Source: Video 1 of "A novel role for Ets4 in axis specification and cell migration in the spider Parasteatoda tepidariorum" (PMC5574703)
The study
The authors sequenced transcriptomes of early spider embryos to find genes that may act in axis formation. They picked the transcription factor gene Pt-Ets4 and tested it by RNAi and by ectopic expression. Their interest is the cumulus, a group of cells that works as an organizer of the dorsoventral axis. It lies under the germ-disc, the embryonic pole of the early embryo.

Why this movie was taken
It compares whole living embryos side by side: A (left) control, B (middle) Pt-Ets4 RNAi, C (right) RNAi against Pt-ptc (patched, a Hedgehog pathway component), used for comparison. For RNAi, adult females were injected with double-stranded RNA and their embryos were filmed; water injection is the stated control. Imaging is transmitted light at room temperature, with no fluorescent marker. The movie runs from stage 3 to stage 9; the printed clock goes from 0 h to 68 h. No scale bar or frame interval is given.

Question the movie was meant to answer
How do the germ-disc, the cumulus and the later body form develop in each knockdown compared with the control?

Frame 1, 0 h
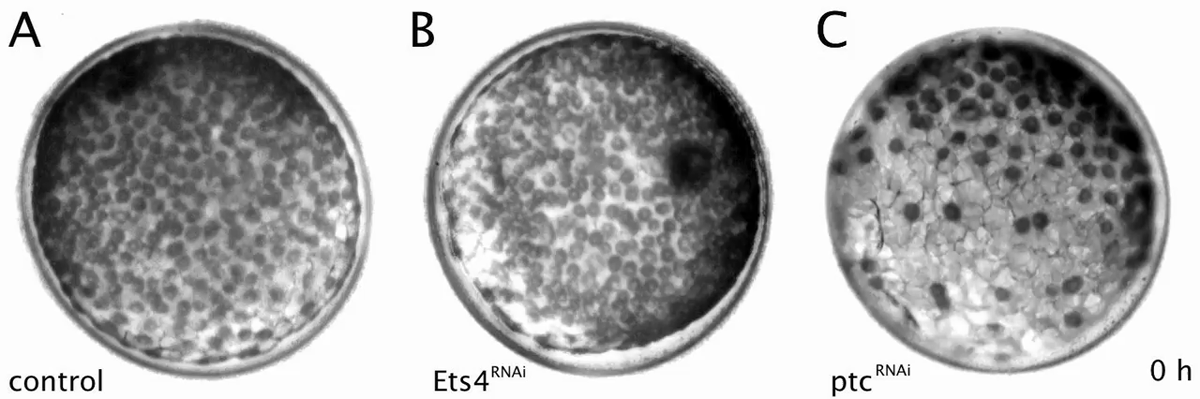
Each embryo is a ball of yolk wrapped in one continuous sheet of surface cells, enclosed by its egg membranes. In normal *Parasteatoda* development, cells on one side shrink and push out their yolk to form the germ-disc, a shape change rather than single-cell migration (PMC4982120). Cells internalised at its centre build the cumulus, which migrates beneath the epithelium to the disc rim; its BMP (Dpp) signal tells the overlying cells to become dorsal. The radially symmetric disc opens there and becomes a bilateral germ band. Knocking down Ets4 tests whether this factor is needed for that sequence; ptc knockdown disturbs Hedgehog signalling, which earlier work links to cumulus migration.

At 0 h the embryos are at about stage 3, and none has a finished disc. The dark, rounded bodies are probably nuclei with their surrounding cytoplasm, and much of the pale yolk between them still lies inside the cells, whose borders are invisible in this light. The bodies are widely spaced over much of the control and Ets4 embryos, and crowd together along one side. The Ets4 embryo has a compact dark cluster, probably the primary thickening that gives rise to the cumulus, and the control has a fainter one at its edge, so early clustering seems possible after the knockdown. The ptc embryo shows few nuclei over large yolk granules, with more at one edge; it is probably seen more from its yolk-rich side, so this sparseness need not be a phenotype.

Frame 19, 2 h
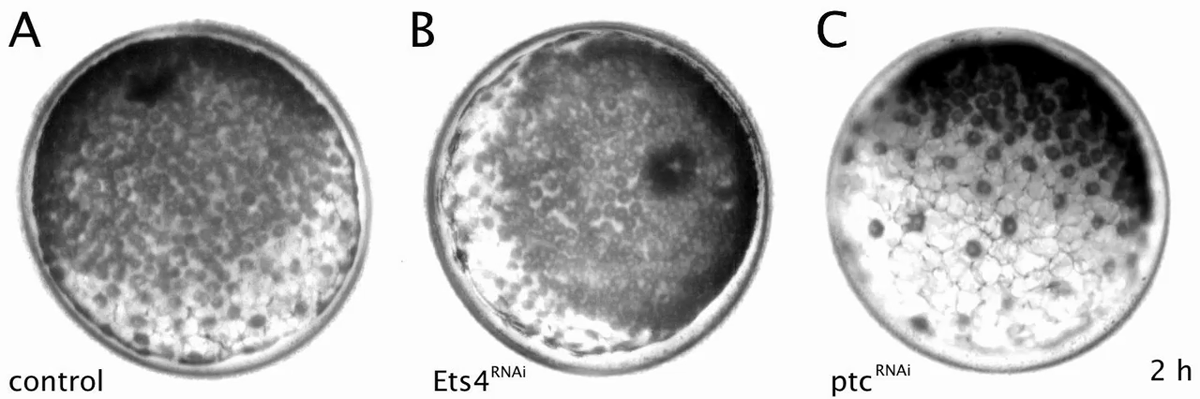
All three embryos are condensing their germ-disc: the cell sheet contracts toward the embryonic pole and leaves a yolk-rich opposite side. In the control and Ets4 embryos, points on the disc draw together by about a sixth in two hours and move as a sheet, bringing the dark nuclei close and baring yolk beyond the edge. Shrinking cells that push out their yolk would do this; in other embryos disc formation needs neither migrating single cells nor cell division (PMC4982120).

The control also has a compact dark cluster in its disc, faint at 0 h and clearer now. The primary thickening is therefore present with or without the knockdown, so Ets4 loss has not visibly blocked its formation. The Ets4 cluster now has a paler middle, perhaps the pit where cells are internalised, though this is a guess.

In the ptc embryo cells pack into a dense cap, while the widely spaced nuclei of the yolk side drift together with the granules, so part of their displacement is probably the whole embryo shifting. No thickening is visible from this side. No cumulus migration is evident yet.

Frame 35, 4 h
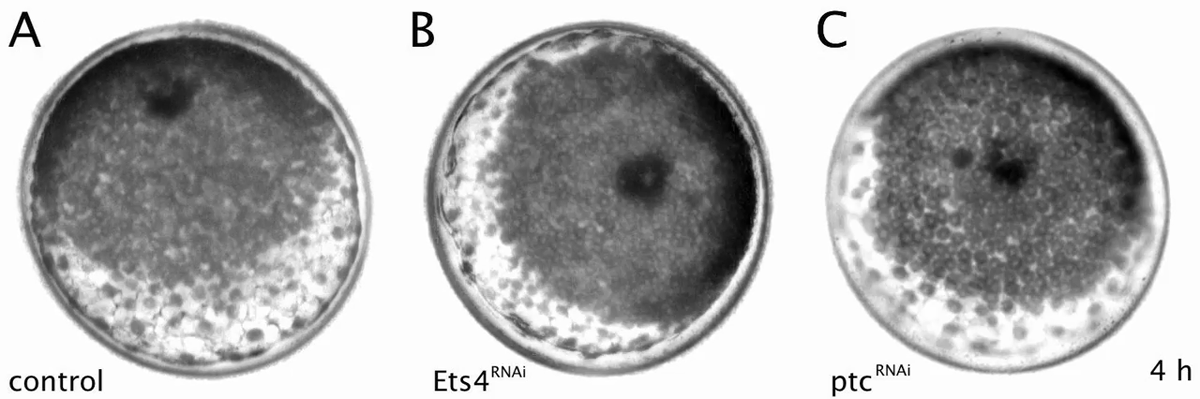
The germ-disc is now compacting into a coherent epithelium in all three embryos. The pale, yolk-filled spaces between its nuclei disappear, and the border against the sparsely populated yolk side becomes sharper. The disc cells probably keep shrinking and expelling yolk as they turn from flat to cuboidal, as described in other embryos (PMC4982120); cell outlines and divisions cannot be resolved here.

The ptc embryo also rolls within its membranes: yolk granules, scattered nuclei and disc travel together, bringing the disc and a dark primary thickening into view. The earlier sparseness was therefore viewing angle, and ptc knockdown has not prevented a disc or thickening from forming. A smaller dark body also becomes distinct beside its thickening, perhaps a few internalised cells, though its identity is uncertain.

The Ets4 thickening stays compact and keeps its small pale centre, consistent with the suggested pit. Small shifts of the clusters in the control and Ets4 embryos may reflect slight turning. No thickening has clearly migrated to the rim, so the knockdowns do not yet differ in cumulus behaviour.

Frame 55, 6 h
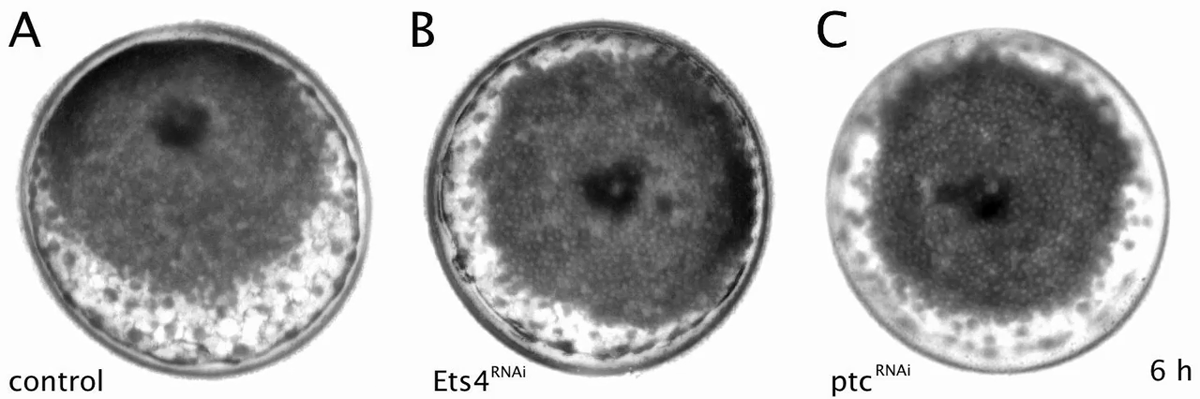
The germ-disc keeps condensing into a tight epithelium, and in all three embryos the thickening still sits well inside the disc. In the ptc embryo the bright yolk gaps between nuclei disappear, leaving a finer, uniform mosaic whose pale dots are probably nuclei. Cells that have shrunk and expelled their yolk would explain this; divisions may make them smaller still. Its rim also draws back from the far edge, so yolk now surrounds the disc. The Ets4 disc likewise exposes yolk around nearly its whole margin, through compaction plus some turning, since its cluster shifts along with the disc.

In the ptc embryo the separate dark body becomes bridged to the thickening late in the interval. The thickening's core hardly nears it, so cells probably spread between them beneath the epithelium. A similar small body now lies beside the Ets4 cluster, so such outliers are not unique to ptc knockdown. The control cluster broadens and shifts away from the visible edge together with the disc around it, so this is mainly turning. No clear cumulus migration has begun.

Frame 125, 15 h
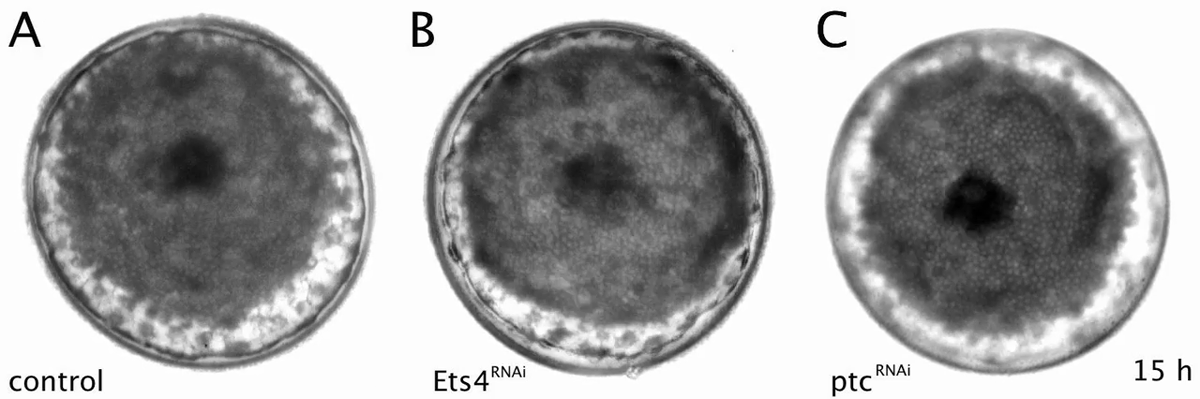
The cumulus now holds together differently in the three embryos. Until about 12 h the Ets4 thickening is a compact ring around its pale centre, much like the control. All three clusters then broaden, by roughly a quarter to a third by 15 h, but only the Ets4 one clearly pales and loses its sharp edge, with dark patches around it. Its cells are probably losing cohesion and spreading beneath the disc, so Ets4 may be needed to keep the cluster together rather than to form it. A focus shift could add blur, but nuclei nearby remain visible.

The control cluster stays as dark as before. Its more central position reflects the embryo rolling, since the disc shifts with it, so this is not migration. The ptc cluster also stays dense and draws in its side arm, suggesting that cohesion survives this knockdown.

The pale centre fades in all three, consistent with a closing internalisation pit. Faint mottling in the control disc suggests that some deep cells spread normally too. No cumulus has reached the rim.

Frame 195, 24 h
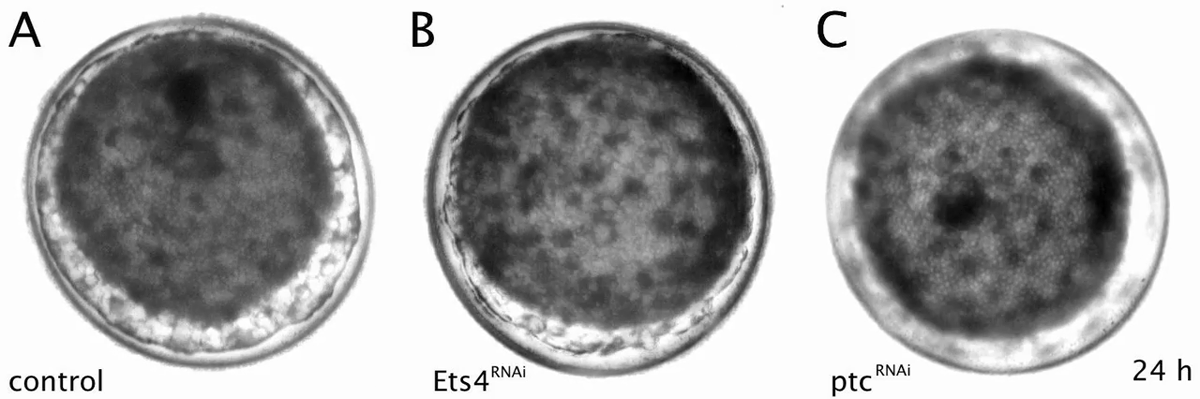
The control cumulus now migrates. It stays near the disc centre until about 20 h, then elongates and travels toward one rim, nearly reaching it by 24 h. The disc margin barely shifts, so this is real movement rather than rolling. A paler group stays behind at the starting point, probably internalised cells that do not belong to the migrating cluster.

The Ets4 cluster breaks into separate pieces from about 17 h, and by 22 to 24 h only scattered patches remain under the disc. Nothing moves as a group, which strengthens the idea that Ets4 maintains cumulus cohesion. The ptc cluster stays near the centre and shrinks as some cells apparently leave it, yet its core persists. Immobility alone therefore does not explain the Ets4 dispersal.

Dark patches spread under all three discs, most weakly in the control, and both knockdown rims darken. These are probably internalised mesendoderm cells, so not every Ets4 patch need come from the cumulus. No disc has opened yet.

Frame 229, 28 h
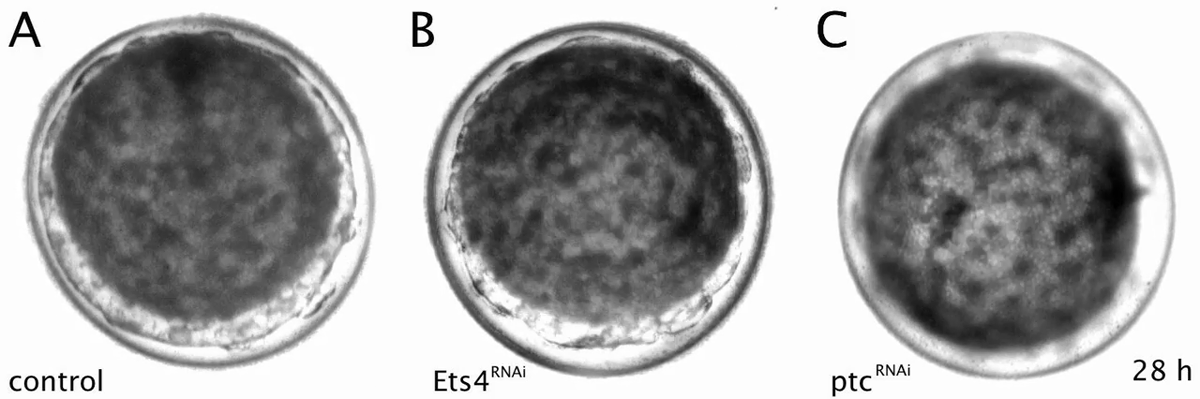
The control cumulus completes its migration. By about 25 h it sits at the disc rim, then blurs into the dark margin, as expected if it curves out of view or spreads beneath the edge. The pale group left behind dissolves into mottling as deep cells spread under the disc. No dorsal opening is clear there yet.

In the ptc embryo the cumulus stays inside the disc, shrinks and becomes ragged from about 25 h. The tissue next to it changes too: the fine mosaic of nuclei gives way to a pale patch with larger, rounder cells, which grows by 28 h. This is probably the start of disc opening in the wrong place, where stranded cumulus cells signal to the epithelium above, though local thinning could look similar. A thick dark mass also bulges from one rim.

The Ets4 embryo shows neither a cumulus nor a local opening. Its deep cells form dark arcs around a paler centre, broadly radial so far but heavier on one side, perhaps through tilt.

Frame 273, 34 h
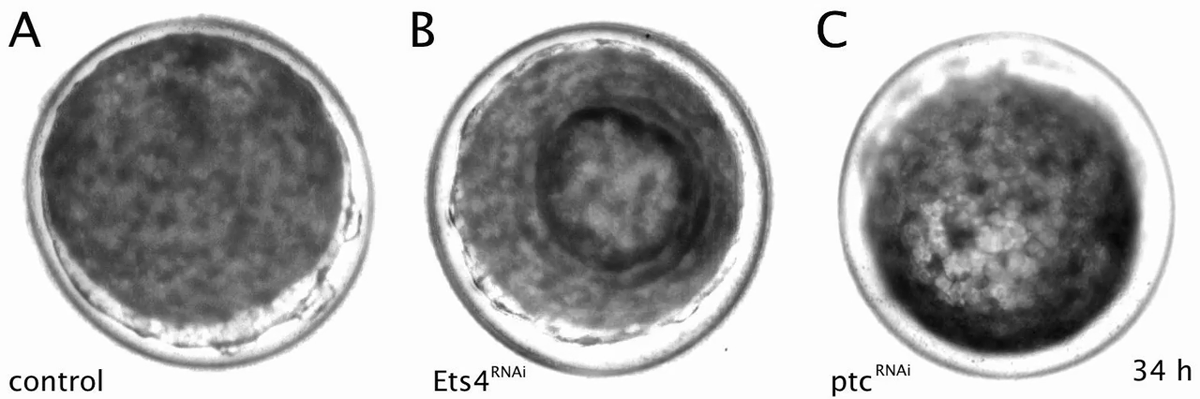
The Ets4 embryo now builds a radially symmetric body plan instead of opening. The dark arcs of 28 h join around the pale disc centre by about 30 h, and the ring sharpens until 34 h, with fainter concentric bands outside it. Cells are probably gathering or folding around the centre, the presumptive posterior. The near-complete circle makes tilt a poor explanation for the earlier one-sidedness. With no localised cumulus signal, no sector appears to be chosen as dorsal.

In the ptc embryo, pale, rounded elements, either large cells or exposed yolk granules, spread to surround the persistent cumulus remnant, most clearly after 31 h. This strengthens the reading of an ectopic opening around a stranded, still-signalling organizer. The rim bulge flattens into a dark crescent as tissue probably shifts away from the opening, though late turning contributes.

The control rim's dark cumulus fades and breaks up, as cumulus cells do after migration in other work (PMC9574639). From about 32 h small pale patches flank its remains, a faint version of the ptc pattern. The embryo turns slightly the other way, so rolling does not bring them into view; they may be the edge of the normal dorsal opening, seen obliquely.

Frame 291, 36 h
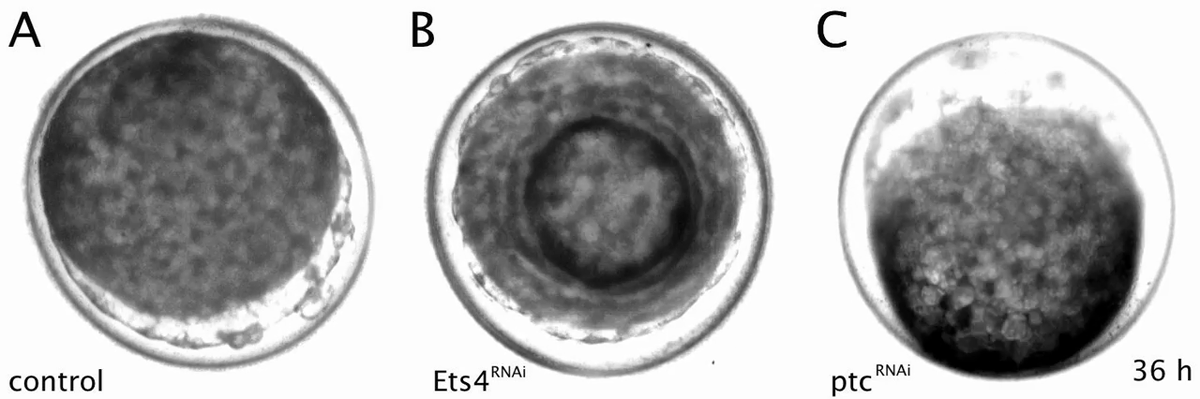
The Ets4 embryo reinforces its radial pattern. The ring stays about the same size but becomes evenly dark, and concentric bands now show on both sides of it, so tissue is probably organising into segment-like zones around the disc centre without a dorsal sector. The ring also shifts toward the middle of the view, probably by slight turning, which further weakens tilt as the cause of its symmetry.

In the ptc embryo, the cumulus remnant persists to about 35 h, then slides toward the dark rim with its surrounding rounded elements and becomes hard to recognise. Their shared displacement, with more pale yolk side appearing opposite, points largely to rolling, not late cumulus migration. Large rounded elements now extend over the dark crescent, so the opening may still be expanding, though exposed yolk could look similar.

The control regains a dark patch near the rim the cumulus reached, while yolk widens at the opposite margin. The mottling across the whole disc shifts toward that rim, by about a fifth of the embryo's radius, so turning probably explains most of this; deep cells gathering there remain possible. The turn also carries the site of dorsal opening toward the edge of view.

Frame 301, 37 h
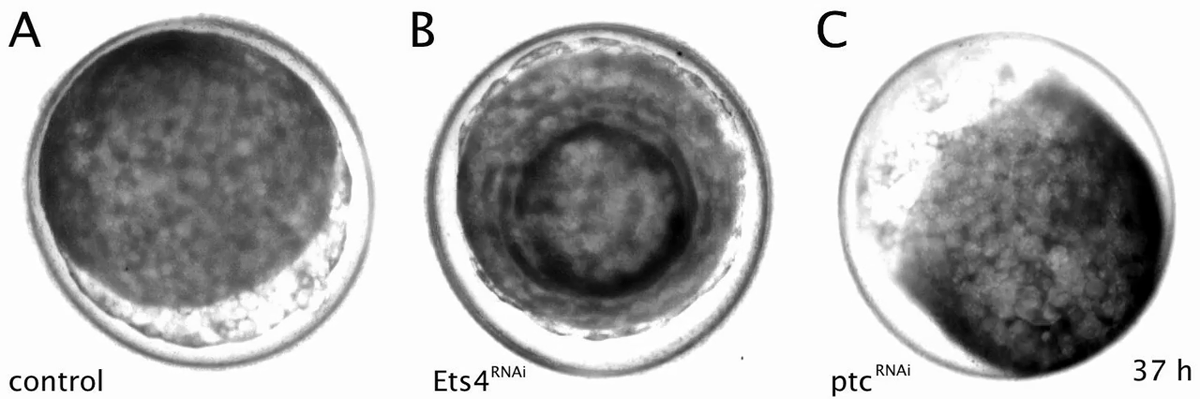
The ptc embryo mainly rolls within its membranes. Its yolk-rich side, rounded elements and dark flank swing round together, most of it early in the interval, so the dark band's move to the neighbouring flank is not tissue migration. Rounded elements still cover much of the turned face, and some change neighbours and outline as they travel. Cells may therefore still be loosening or spreading around the ectopic opening, although shifting yolk granules could look the same. No compact cumulus can be followed.

The Ets4 embryo keeps its closed ring while the bands outside it sharpen, especially along one side. This supports radial patterning around the disc centre, with tissue probably thickening into repeated zones; whether these are true segments cannot be told without markers. No dorsal sector appears.

In the control, the dark rim patch blends into a broader arc as more yolk appears opposite. Slight turning explains this as well as deep-cell spreading does, so dorsal opening remains unresolved.

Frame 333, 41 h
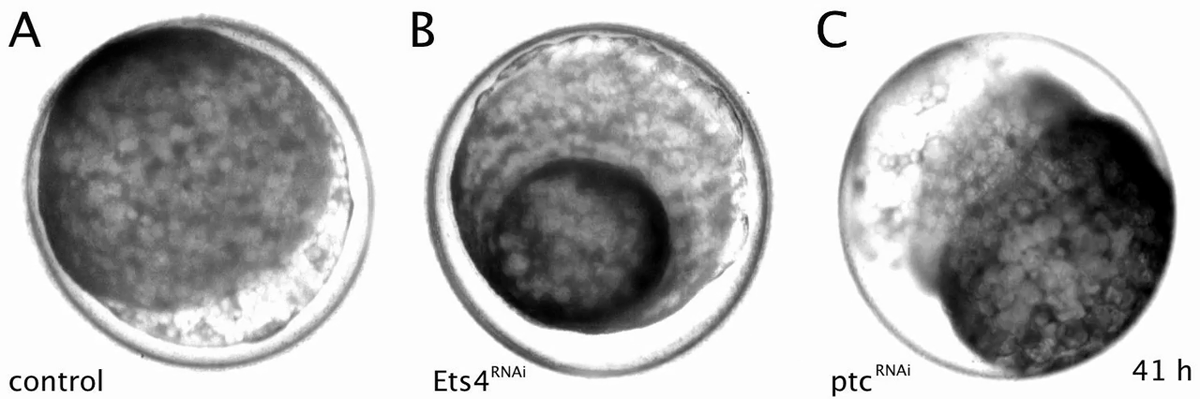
The Ets4 embryo is now drawing its radial tissue toward the disc centre. Between about 38 and 40 h the nearest outer bands close up against the ring and merge with it, leaving one thick, sharply edged wall and paler, coarsely mottled tissue beyond. The ring also moves off-centre, largely through turning. Turning alone should show the bands on the widening side more face-on, yet they are lost there, so tissue is probably folding or tightening around a bulging posterior end. The wall still closes on itself, with no dorsal sector.

In the ptc embryo, a waist appears from about 40 h: both flanks indent where the dark tissue meets the yolk-rich side, and the dark domain rounds up into a lobe. A belt of embryonic tissue around the ectopic opening is probably contracting and squeezing the yolk, though some turning contributes.

The control surface becomes coarser while its dark rim patch persists; dorsal opening still cannot be confirmed.

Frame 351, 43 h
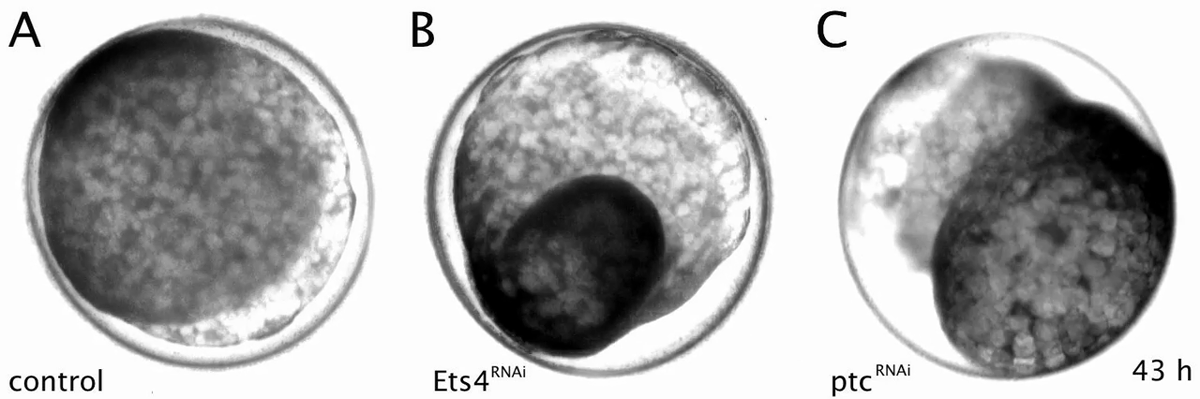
The Ets4 embryo is now pinching its posterior tissue into a bud rather than spreading it as a germ band. The thick wall turns from a near-circle into a smooth, oval, dark mass, and its pale centre shrinks toward the outer side, most rapidly from about 42 h. A shallow indentation forms where the mass meets the rest of the embryo. Tilt alone could shift the centre, but not easily produce this indentation. A closed belt of tissue is therefore probably constricting around yolk, as expected when no dorsal opening releases the ring. Outside it, the bands fade and coarse yolk shows through, so the intervening tissue is probably thinning or being drawn in.

The ptc embryo deepens its waist too: the dark lobe gains a smoother, sharper outline, and the notch against the yolk-rich side widens. Continued constriction seems likely, with some turning.

In the control, the disc margin advances over the yolk along one stretch by about a tenth of the embryo's radius, while yolk begins to show up the adjoining flank. The mottling across its face hardly moves, so rolling cannot explain this well; the disc is probably starting to extend as a germ band, with its dorsal side opening toward that flank.

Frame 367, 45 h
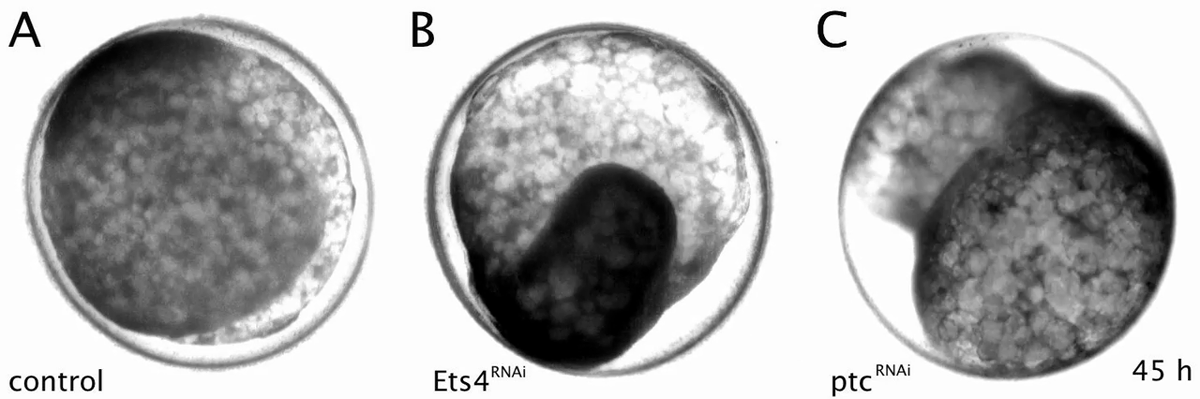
The Ets4 embryo is now lengthening its posterior bud into a closed, tube-like outgrowth. The oval mass steadily becomes a blunt finger: its inner end pushes over the yolk while its outer end bulges toward the egg membrane, and the notch on one side deepens. Its pale centre darkens but still shows rounded, yolk-like granules, so a thickening wall probably encloses yolk. Convergence of cells around this wall could drive the lengthening without a dorsal side; an independent Pt-Ets4 knockdown also produced tail-like protrusions around the closed blastopore (PMC9535882). Turning may contribute by showing the bud more from the side.

In the ptc embryo, the lobe's edge advances over the yolk-rich side and the waist sharpens, consistent with continued constriction. Rounded elements spread across the lobe's face as its dark border narrows, suggesting that the overlying tissue is thinning or parting, though turning could expose them too. A second dark shoulder forms beyond the waist, so embryonic tissue probably lies on both sides of it.

The control's tissue is moving rather than rolling. Its mottled face typically shifts by less than a twentieth of the radius, while the margin advances over the yolk by more than a tenth and coarse yolk clears along one flank. This fits a germ band extending beside a spreading dorsal field, known to expand at this stage (PMC9574639), although its cells cannot be identified here.

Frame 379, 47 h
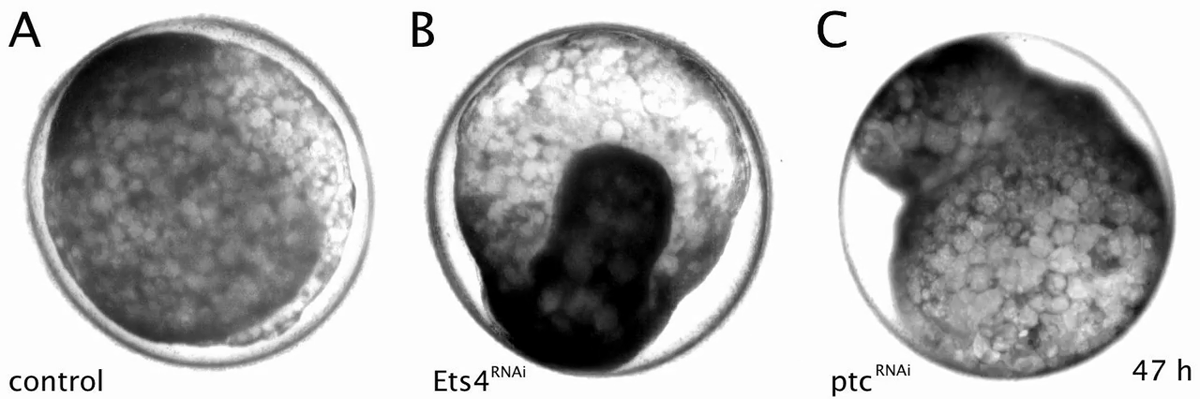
The Ets4 embryo now constricts around its yolk as its closed posterior bud keeps growing. The bud straightens and its blunt inner end pushes a little farther over the yolk. From about 46 h dark shoulders build up on both sides of its base, and the body tapers there with indentations on both flanks. A rigid turn would not make a new neck, so a closed belt of tissue is probably tightening and feeding cells into the outgrowth. With no dorsal gap, that tension cannot be released by opening.

In the ptc embryo the waist moves toward the smaller end, the larger lobe takes up more of the egg, and the smaller one shrinks and darkens. Constriction may be pushing yolk across while embryonic tissue gathers at the smaller end, though rolling clearly contributes. Larger, paler elements on the big lobe look increasingly like yolk under thinned tissue, so not all those called cells earlier need be cells.

The control clears more yolk along one flank as its tissue covers most of the remaining yolk on the adjoining margin, again with its mottled face almost still. It forms no waist or bud; a widening dorsal field beside an extending germ band is the likeliest reading, though not proven without cell markers.

